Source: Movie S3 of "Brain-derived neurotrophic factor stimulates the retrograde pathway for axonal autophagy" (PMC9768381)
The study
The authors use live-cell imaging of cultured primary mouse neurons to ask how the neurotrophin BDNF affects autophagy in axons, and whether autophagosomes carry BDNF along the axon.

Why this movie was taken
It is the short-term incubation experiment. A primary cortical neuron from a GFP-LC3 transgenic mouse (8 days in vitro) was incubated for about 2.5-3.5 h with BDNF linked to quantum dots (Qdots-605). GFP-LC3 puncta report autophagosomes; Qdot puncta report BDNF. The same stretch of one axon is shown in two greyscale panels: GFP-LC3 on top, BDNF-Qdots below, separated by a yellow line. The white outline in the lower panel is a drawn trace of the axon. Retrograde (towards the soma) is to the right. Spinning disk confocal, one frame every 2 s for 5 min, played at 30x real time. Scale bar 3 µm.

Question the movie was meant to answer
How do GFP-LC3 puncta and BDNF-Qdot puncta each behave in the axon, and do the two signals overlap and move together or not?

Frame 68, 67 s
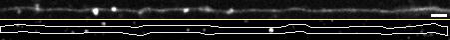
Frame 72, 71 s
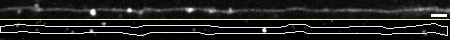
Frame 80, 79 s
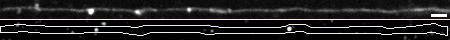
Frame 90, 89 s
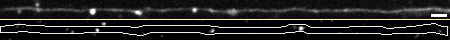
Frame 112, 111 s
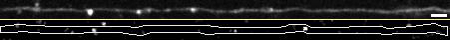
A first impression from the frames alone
Different cargoes stall at the same few places, most of them at bends in the axon. Seen: the smaller autophagosome and the second clear Qdot both stall at the first bend. An earlier dim Qdot (79-102 s), the mid-axon autophagosome (about 135-300 s) and the second Qdot (about 200-223 s) all park at the second. The brightest Qdot stays in the third zone for about 130 s (roughly 85-214 s), returns to its earlier position there at 180-188 s, and the second Qdot ends the movie there. The brightest Qdot also slows near the fourth. One exception is the stop near 43-44 µm, with no obvious bend, although LC3 structures and another dim Qdot had paused there. Inference: fixed local features such as boutons, microtubule ends, mitochondria or narrowings may control both cargo types, so overlap at these sites would overstate biological association. The match to bends was noticed after the fact.

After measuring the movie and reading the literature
Axonal cargoes share stops; bends not shown responsible
In one axon, autophagosomes and BDNF-carrying endosomes do halt at some of the same places, but the stops do not follow its bends, and in four of five close meetings the two organelles jiggled together while side by side.

Two things could not be settled and come first: these movies carry no marker for boutons, microtubule ends or mitochondria, so the cause of stopping is untested; and the test for sequential reuse of sites came out not significant. Everything below concerns one axon.

Organelles here move in runs broken by long waits, and the reader is right that waits recur at a few places. All five listed stops appear in the raw kymographs, in tracks of four LC3 puncta and three Qdots (a fifth LC3 track) and in the authors' kymograph.

First, bends. Curvature of the axon's centreline at waiting places equals that at shifted positions (p=0.48), though the test found simulated bend-stalling in 82% of runs. The list left out the second Qdot's longest wait, beside the brightest autophagosome at 16-18 µm, and waits near 35 and 51 µm. A quarter of the axon counts as near a bend, so a match comes easily.

Second, shared sites. LC3 and Qdot waits overlap more than independent shifts predict (p=0.003), but not significantly without the two pairs present at the same time (p=0.22). Concurrent stays exceed chance (7 v 1.4, p=0.005); sequential reuse does not (4 v 2.1, p=0.18). Reuse is visible at two of five sites, about 40 and 43 µm, the latter without a bend. Movies S4 and S1 hint at repeats, neither significant.

Third, neighbours that move together. Of five LC3-Qdot encounters, four show correlated steps and one does not; two of the four fail in other windows, leaving two that hold throughout. In the clearest, faint LC3 puncta reach the parked bright Qdot at about 120 s. One, seemingly the co-positive run marked by the authors, leaves by about 136 s. Another stays, and from 138 to 176 s LC3 and Qdot shuttle together (position r=0.87), then separate, LC3 somaward and Qdot back. GFP at the Qdot is absent before and after, excluding bleed-through. Whether this is attachment or shared confinement is unknown.

The paper plots these tracks but, in the passages and figures read, analyses neither pause sites nor these meetings; it mentions one tethered pair in overnight-treated axons and scores only net-retrograde organelles. Stopping at boutons, microtubule ends and stationary organelles is known. This is a small case of a known kind, with the bend explanation unsupported. The reader's caution that overlap at stops is weak evidence of association stands for simple overlap; the two consistent co-moving pairs are an exception.

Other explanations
1. Fixed molecular or structural stop sites acting on each cargo independently: ~28%. For: 2 of 5 listed sites (~40, ~43 µm) are reused by LC3 and Qdot after gaps; possible repeats in S4 and S1. Against: sequential sharing not above chance (p=0.18 at 5 px, 0.08 at 8 px); independent stalls would not give shared steps. Can coexist with the main account. Needs markers, which these movies lack.
2. Bends or width changes cause stalls: ~5%. Against: curvature p=0.48 with 82% simulated power; the 43, 35 and 16-18 µm stays are not at bends. The 26 µm kink holds a static LC3 spot before the punctum arrives.
3. Random pausing alone: ~6%. Sequential matches fit it; the concurrent excess and shared steps do not.
4. Artefact (bleed-through, drift, axon sliding): ~1%. The same bright Qdot has no GFP at 86-116 or 180-214 s.

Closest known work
Nearest, opened passages: PMC6884526, SIPA1L2/LC3b amphisomes stop preferentially at single active boutons. Same: LC3 organelles stopping at discrete axonal places. Differs: synapse marker, and one amphisome class rather than two separate cargoes.
PMC7873188 (opened passages): synaptic vesicle precursors in C. elegans pause at microtubule ends; warns that a vesicle pausing where another is stalled may be stopped by it. Different cargo.
PMC6823667 (opened passages): review stating that stationary cargo and actin-rich regions impede cargo of any type, citing Sood 2018 and Che 2016; those originals (PMC13083050, PMC4695265) could not be opened.
PMC9008462 (opened passages): QD-BDNF pauses, back-and-forth motion and closely paired QDs; no LC3.
PMC6333918 (search abstract only): late endosomes pause on mitochondria.
Left as new: only the short reversible LC3/BDNF-Qdot co-shuttling, 1 clear event.

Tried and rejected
Bend, width and slope association: none. Drift and bleed-through: excluded. Whole-axon sliding: distant pairs mostly uncorrelated; L3-Q1 0.22 (p<0.01) and L1-L4 0.32 (p=0.02) are weak exceptions. Rigid L1-Q2 attachment: rejected (position r -0.56 in one window, 0.48 in another). L2-Q2 co-movement: not shown. Repeat of stop sites in S1 and S4: not significant. Qdot enrichment at S4 LC3 stays: none seen. Limits: eight waypoint-guided tracks in one axon; pauses within a track are not independent; many tests uncorrected; time-shift nulls have few shifts; leaving out the concurrent pairs was decided after seeing the data.

